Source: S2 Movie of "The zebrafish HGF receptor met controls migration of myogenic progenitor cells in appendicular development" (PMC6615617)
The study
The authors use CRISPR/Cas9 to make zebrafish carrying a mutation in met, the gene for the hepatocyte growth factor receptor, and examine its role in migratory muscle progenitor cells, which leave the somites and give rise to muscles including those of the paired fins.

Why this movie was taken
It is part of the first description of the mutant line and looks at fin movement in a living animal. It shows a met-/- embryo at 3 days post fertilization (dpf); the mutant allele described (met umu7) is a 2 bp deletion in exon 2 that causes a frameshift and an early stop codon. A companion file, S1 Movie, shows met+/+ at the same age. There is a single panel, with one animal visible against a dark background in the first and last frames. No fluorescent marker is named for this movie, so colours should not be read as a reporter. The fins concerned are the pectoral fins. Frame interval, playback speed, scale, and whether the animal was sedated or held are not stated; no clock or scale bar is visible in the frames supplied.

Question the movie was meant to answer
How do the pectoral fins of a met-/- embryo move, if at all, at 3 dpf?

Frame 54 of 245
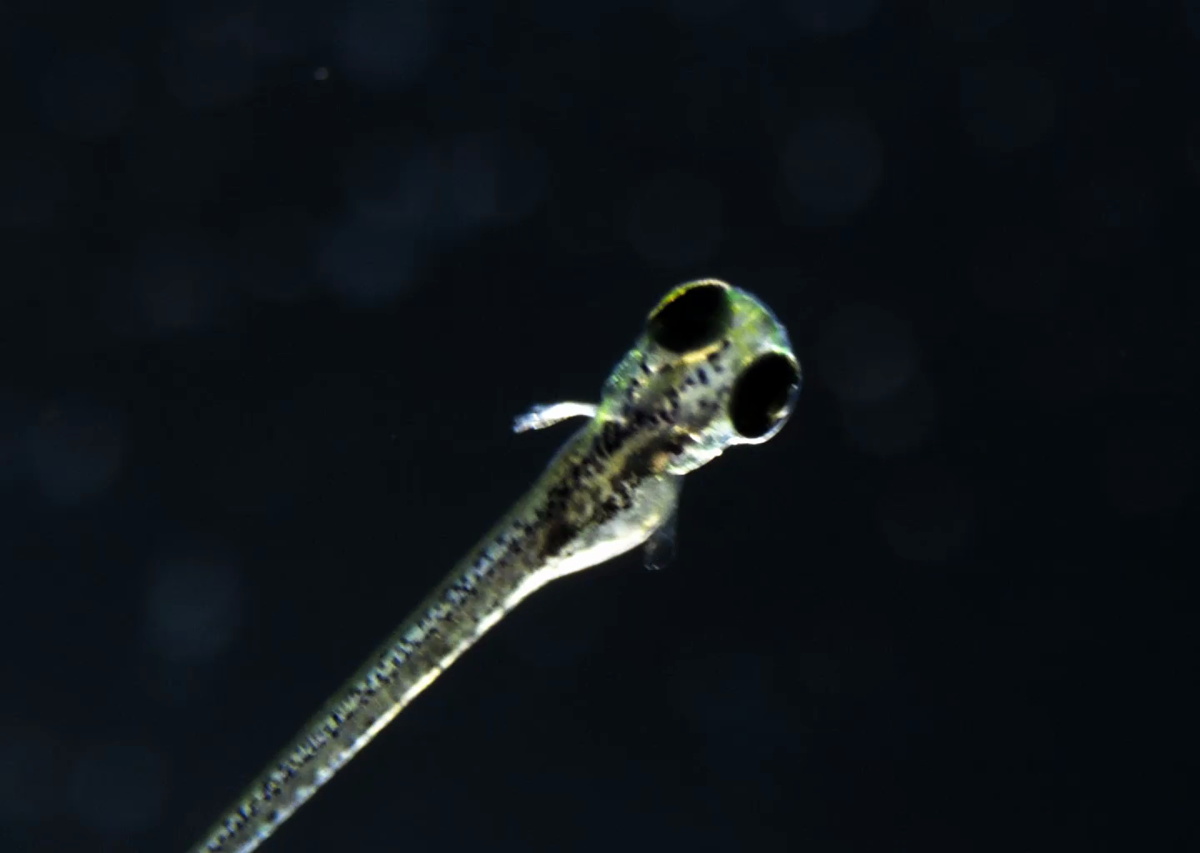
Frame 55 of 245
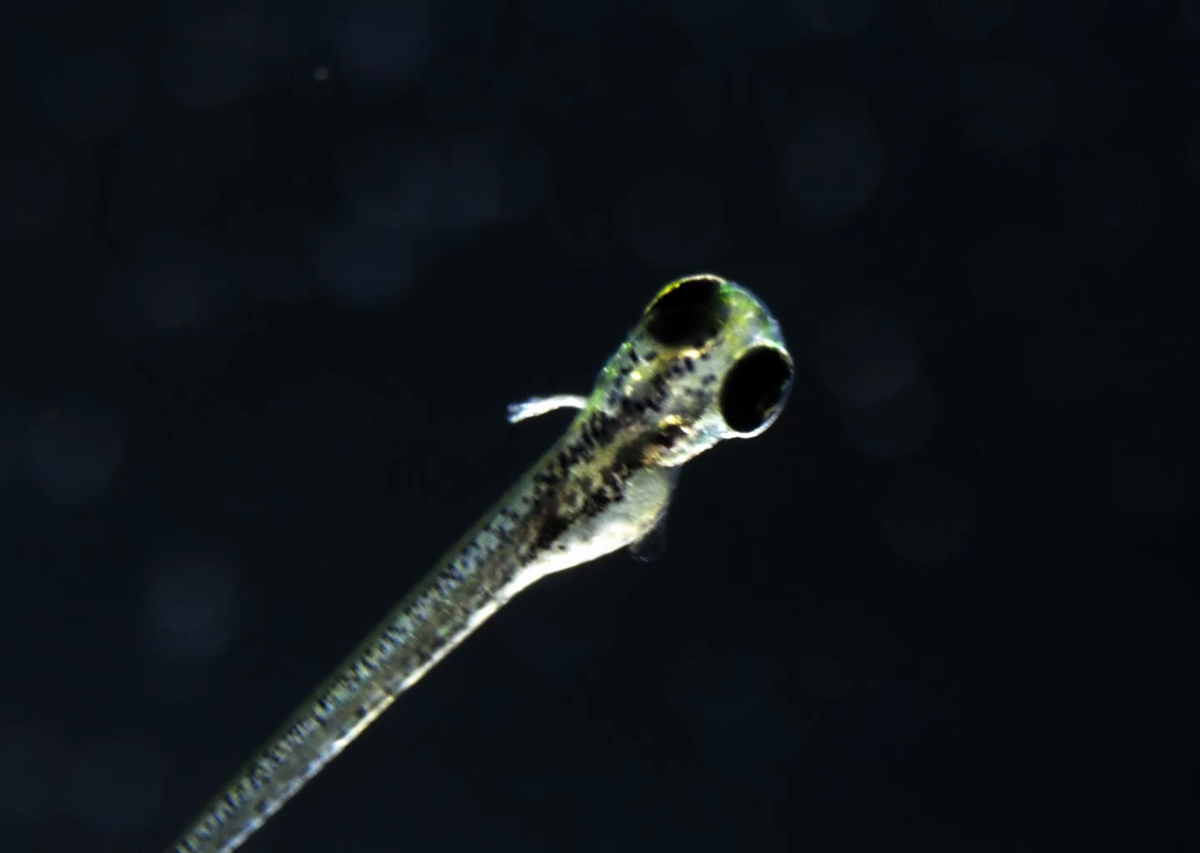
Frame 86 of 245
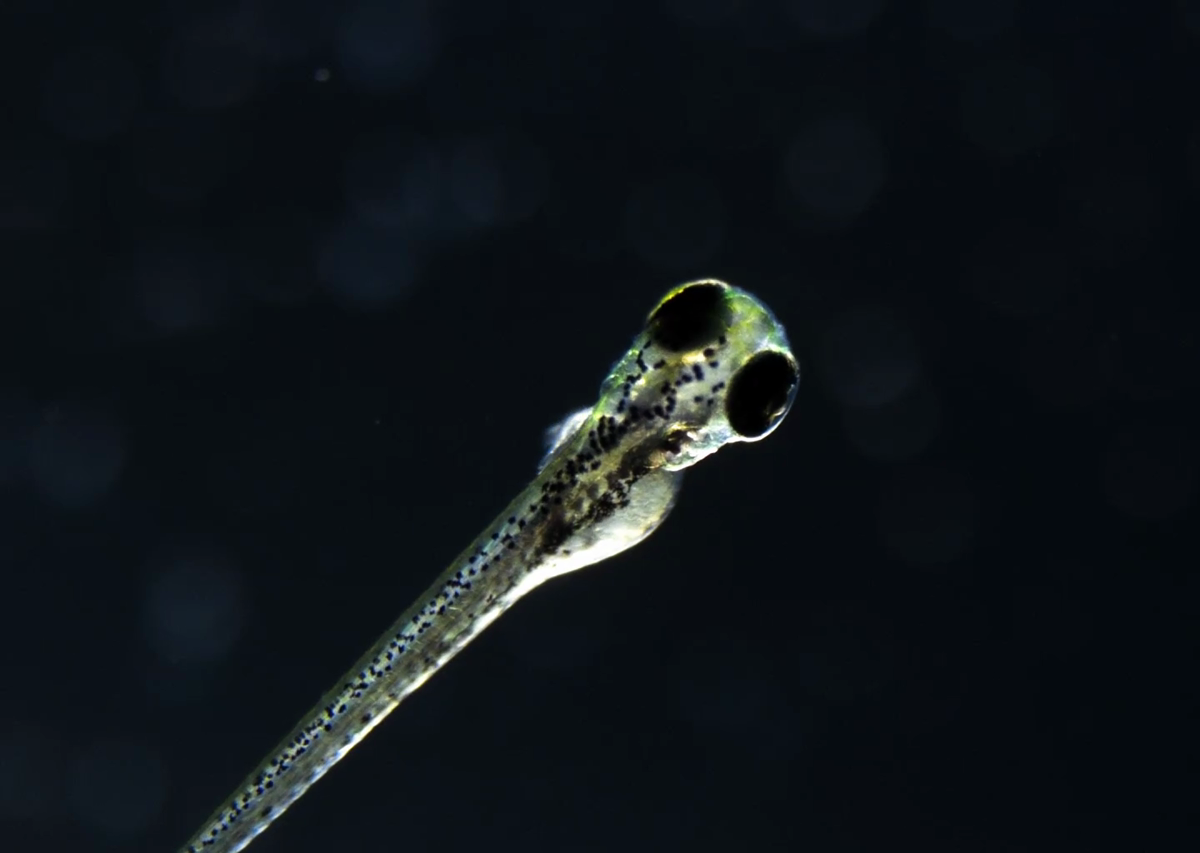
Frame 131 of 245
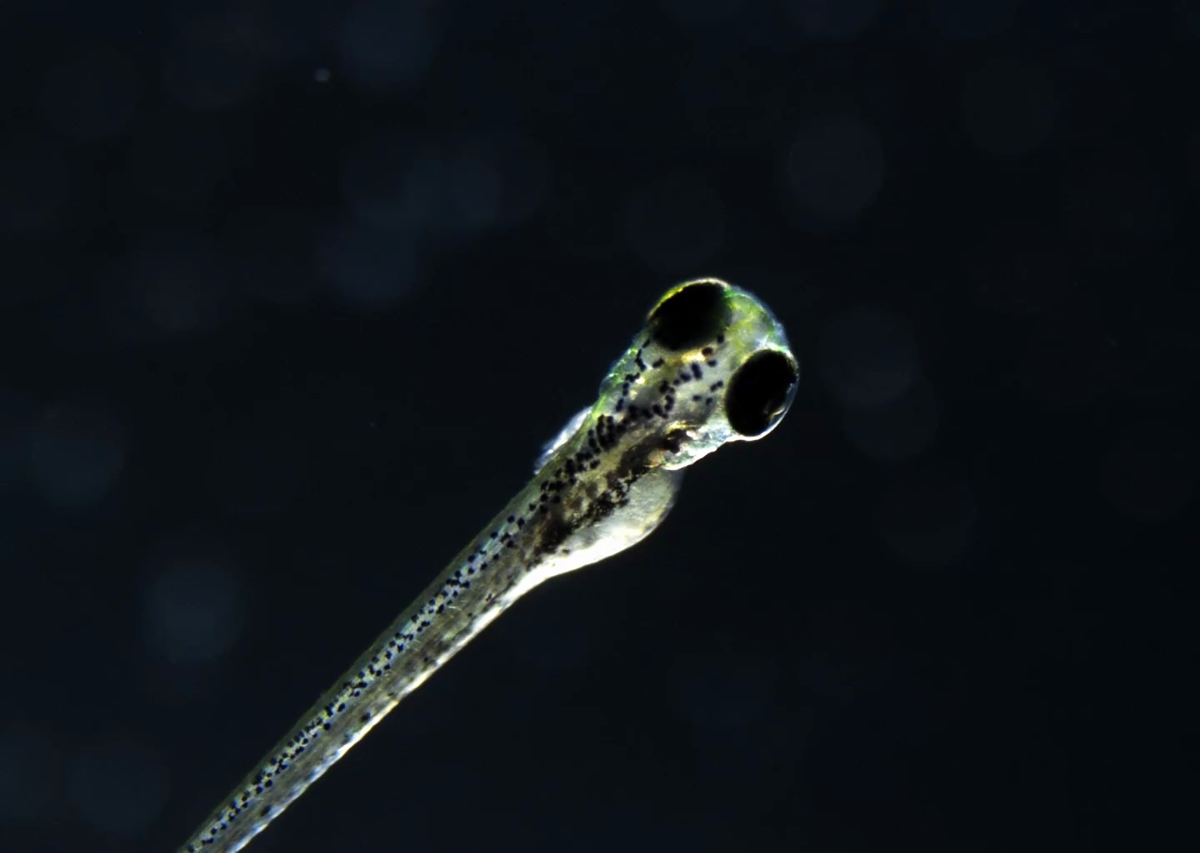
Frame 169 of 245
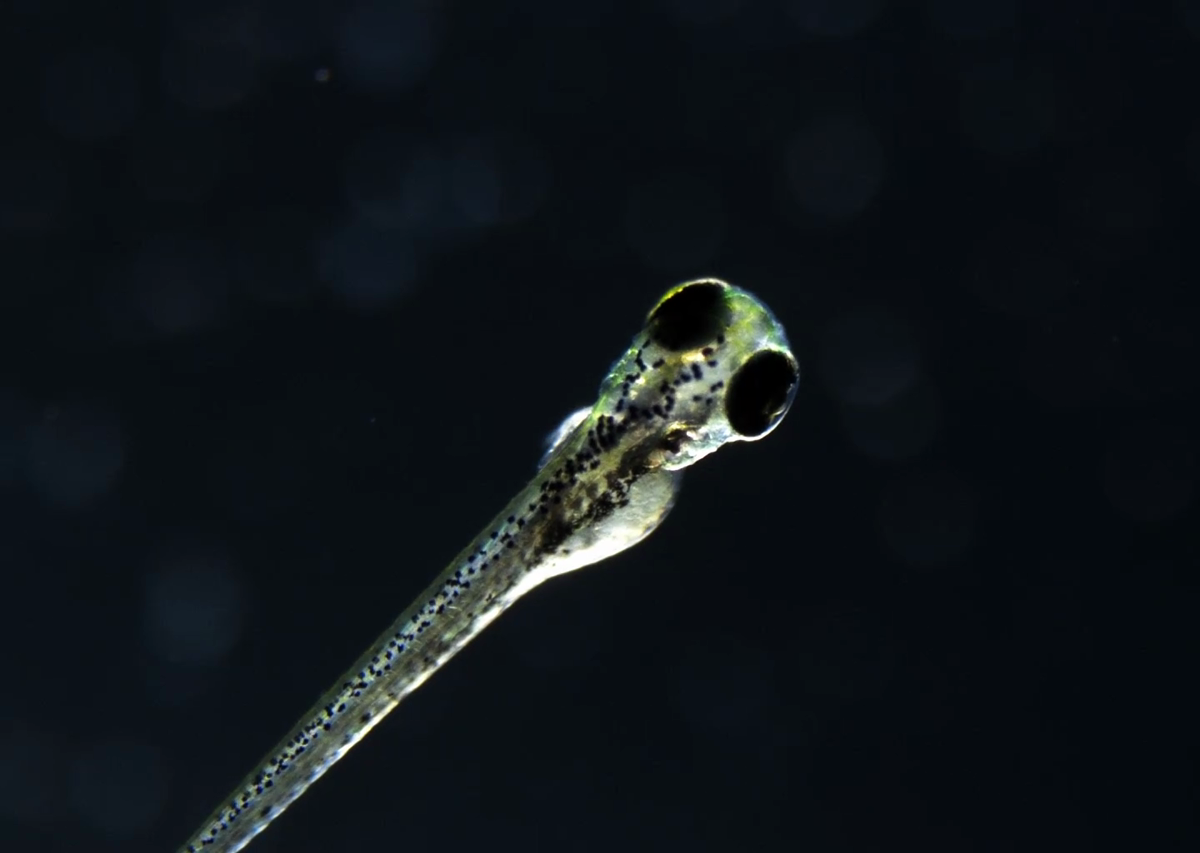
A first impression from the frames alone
Movement confined to the adducted position: possible adductor-biased residual muscle. Seen: the fin goes from about 37 degrees to under 10 degrees in a few frames and stays there while fluttering. It never sweeps forward past its resting angle, whereas the notes describe wide sweeps in met+/+. Inference: if muscle drives this, adductor force dominates and abductor strokes are missing or too weak to lift the fin. Loss of Met could leave the two opposed muscle sheets unequally populated. Alternatives are a normal fin-tuck command acting on weak muscle, or water pressing the fin down.

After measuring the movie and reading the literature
Mutant fish fins close but barely open
In one filmed 3-day-old met mutant zebrafish both side fins snapped shut against the body once, then slowly drifted open without the wide forward strokes of the one filmed normal fish, which fits the authors' own counts showing the fin-opening muscle almost absent and about half of the fin-closing muscle left.

The larval pectoral fin is opened by one thin muscle sheet, the abductor, and closed by another, the adductor. The first reader saw a met-/- fin move only toward the body and guessed that mainly the closing muscle remained. The movement is largely as described in this one larva, and the guess matches what the authors counted in others.

What went against it comes first. In frame 58, just before closing, the fin fans outward for one blurred frame, to 43 degrees against 36 at rest, so 'never' is too strong. And a regular flutter rhythm is not secure: a permutation test over the whole tuck gave p = 0.0025, but only one of four separate windows passed a stricter noise model.

With the animal aligned to its trunk, the near fin rests at 35.9 degrees from the flank, collapses to 2 degrees by frame 61, averages 1.6 degrees through frame 189 and drifts back to 31.6 by frame 245. The other fin vanishes and returns at nearly the same frames, so this is one two-sided tuck. Re-opening is slow and saturating, at most 3.9 degrees per frame. That suggests recoil rather than muscle, which is inference. While tucked, the near fin makes small fast movements about eight times larger in area variation than at rest, and after frame 84 the trunk shows little motion at that rate. Frame rate is unknown, and normal fins beat near 30 Hz, so sampling may distort the rhythm.

The single met+/+ fish behaves differently: its near fin swings from about 50 degrees to roughly 79-125 in four hand-read frames, and its far fin opens by about 50 degrees in one frame.

The tuck alone proves nothing about muscle, because normal larvae hold their fins in during fast swimming. Water pressure is unlikely: the fins stayed out during the largest body movements and stayed in after the trunk settled. That this larva simply did not try to open its fins cannot be excluded.

The paper settles the anatomy. At 3 dpf the abductor is absent in 80% of mutants and the adductor present in all twenty; Fig 3F-G plots near-zero abductor and about half the normal adductor fibres. The filmed animal itself was not stained. The text calls fin function impaired; I found no account of direction or timing.

I rate the interpretation supported, about 80% likely as the main cause, and already in the source paper. What is left over is a modest description of movement in one larva. More mutants filmed at a known high frame rate, then stained, would test it.

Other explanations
(1) Normal tuck command with both sheets merely and equally weak: the tuck is a normal posture (PMC3281131, PMC4097112), but equal weakness is contradicted by the fibre counts; about 6% as the whole account. (2) This larva did not attempt an abduction in the clip: cannot be excluded with one movie; about 10%. (3) Water pressing the fins in: fins stayed at 35-38 deg through the largest trunk motion (34-57) and stayed tucked over 100 frames after the trunk settled; about 2%. (4) Motor-neuron defect from loss of Met: untested; about 2%. For the fast fin movements alone: trunk motion or registration noise is unlikely after frame 84 but not separable before it; slow camera sampling of a faster beat, heartbeat or vibration is not excluded, though the fin is quiet in 1-33 and 206-226.

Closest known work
Nearest: PMC6615617 (opened): same line and movie; reports abductor loss with adductor persistence and impaired fins. Left as new: only a description of movement direction and timing in one larva. PMC3281131 (opened): normal larvae keep fins adducted in short-latency escapes and fast swims and abduct alternately in slow swims; same tuck, no mutant. PMC4097112 (opened): two opposed muscle sheets, about 30 Hz beat in slow swimming, fins held to the body in fast swimming; no mutant. PMC6004694 (opened): HGF/MET expression across vertebrates, no fin movement. Not opened, hits only: PMC2656488, PMC3695967.

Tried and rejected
First registration left rotation at zero, replaced in a check. Eye detection failed near frames 50-60. Tip angle is clipped by the flank and cannot resolve flutter, so area/ROI was used. No duplicate frames found. Firm rhythm claim dropped after windowed AR(1) tests. S1 automatic leading edge failed on frames 132-148 (saturated at the body edge) and in part on 43-60; only the clear far-fin step 47-48 is used. Searches returned no study directly on abductor/adductor motor drive.

